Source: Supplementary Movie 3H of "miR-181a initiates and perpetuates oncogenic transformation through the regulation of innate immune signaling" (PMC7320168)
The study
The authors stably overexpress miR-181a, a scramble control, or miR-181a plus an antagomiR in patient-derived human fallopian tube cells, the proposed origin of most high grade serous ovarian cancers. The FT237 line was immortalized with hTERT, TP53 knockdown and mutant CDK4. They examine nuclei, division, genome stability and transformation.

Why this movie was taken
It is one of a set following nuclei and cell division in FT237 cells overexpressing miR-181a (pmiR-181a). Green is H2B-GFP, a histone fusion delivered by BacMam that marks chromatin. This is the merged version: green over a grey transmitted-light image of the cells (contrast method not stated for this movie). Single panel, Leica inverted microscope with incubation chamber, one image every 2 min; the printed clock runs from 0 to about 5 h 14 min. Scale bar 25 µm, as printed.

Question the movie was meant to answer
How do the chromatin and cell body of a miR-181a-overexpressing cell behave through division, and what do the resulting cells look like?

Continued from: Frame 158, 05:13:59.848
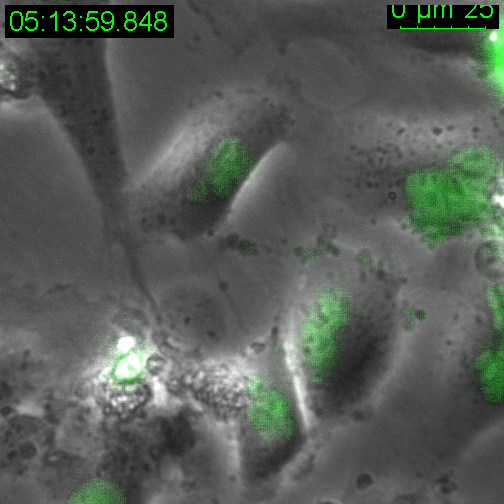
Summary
The central fallopian tube cell passed through one abnormal, three-way division. It began flat, with a bilobed nucleus whose lobes slid apart but stayed joined or touching (0:00–0:52). H2B-GFP texture coarsened from about 0:48, and chromatin condensed clearly between 1:04 and 1:14, shrinking by half in area into one C-shaped mass. Actomyosin contraction and loss of adhesions probably drove retraction (1:04–1:14) and rounding into a sphere by 1:20. The chromosomes closed into a Y-shaped mass, then by 1:30–1:34 a plate-like bar with a fainter shoulder, held until about 1:58. The cell stayed round for about 50 minutes, probably while the spindle checkpoint waited for attachment. In anaphase (2:14–2:18) one chromatin set moved to the left, and the cortex indented and formed three lobes by 2:22. The right and lower sets were first distinguishable at 2:24–2:30, merged or overlapped again, and resolved by about 2:52. The lobes re-adhered and flattened at different rates (2:44–3:40), and their chromatin spread into interphase-like nuclei. Migration then drew them apart, and the last visible link between the left and lower daughters was lost between 4:28 and 4:34. p53 knockdown may permit such daughters to persist. A neighbouring cell died early on, probably by apoptosis followed by secondary necrosis.

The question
The movie answers most of this, especially beside the H2B-GFP recording of the same field without overlay. The cell rounds (1:20), divides into three lobes (2:22–2:32), and respreads as three bodies with borders between them (3:40, 5:14). Its chromatin condenses, forms a Y and then a bar, and segregates three ways, with each daughter holding about a third of the H2B-GFP signal near 3:00–3:16. The nuclei end irregular, lobed or notched. In a scramble-control movie, one cell divides into two, about 20 minutes after rounding, with compact, oval nuclei; that is one cell with a different reporter, so it cannot show that miR-181a caused the difference. Separation of the left daughter is likely; full abscission between the lower and right daughters is unproven. Spindle poles, chromosome counts and nuclear envelopes are unlabelled, so tripolarity and aneuploidy are inferred.

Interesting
1. The dividing cell began with a bilobed nucleus: two nuclei or one deeply notched nucleus. An earlier failed cytokinesis could have supplied extra centrosomes, and in other tetraploid cells loss of p53 function raises multipolar mitosis (PMC3208627), but confidence is low because the lobes' signal is continuous and condenses as one mass. Labelling centrin, tubulin, lamin and a membrane marker, and following lineages from the previous division, would test this; single-cell sequencing would measure inheritance in the three daughters.

2. The left and lower daughters lose their thin neck only after moving apart, about two hours after furrowing began. Traction may help complete abscission, but the neck may be only a retraction fibre, so confidence is low. Imaging midbody proteins and ESCRT-III while inhibiting migration would distinguish these.

3. The upper-right neighbour keeps a multilobed nucleus throughout without mitotic rounding, and another neighbour's nucleus is also lobed, so abnormal nuclei also occur outside this division. The persistence is clear; its origin is unknown. Lamin B1 and membrane imaging in 3D could separate multinucleation from envelope weakness, with scramble and antagomiR cells compared for frequency.

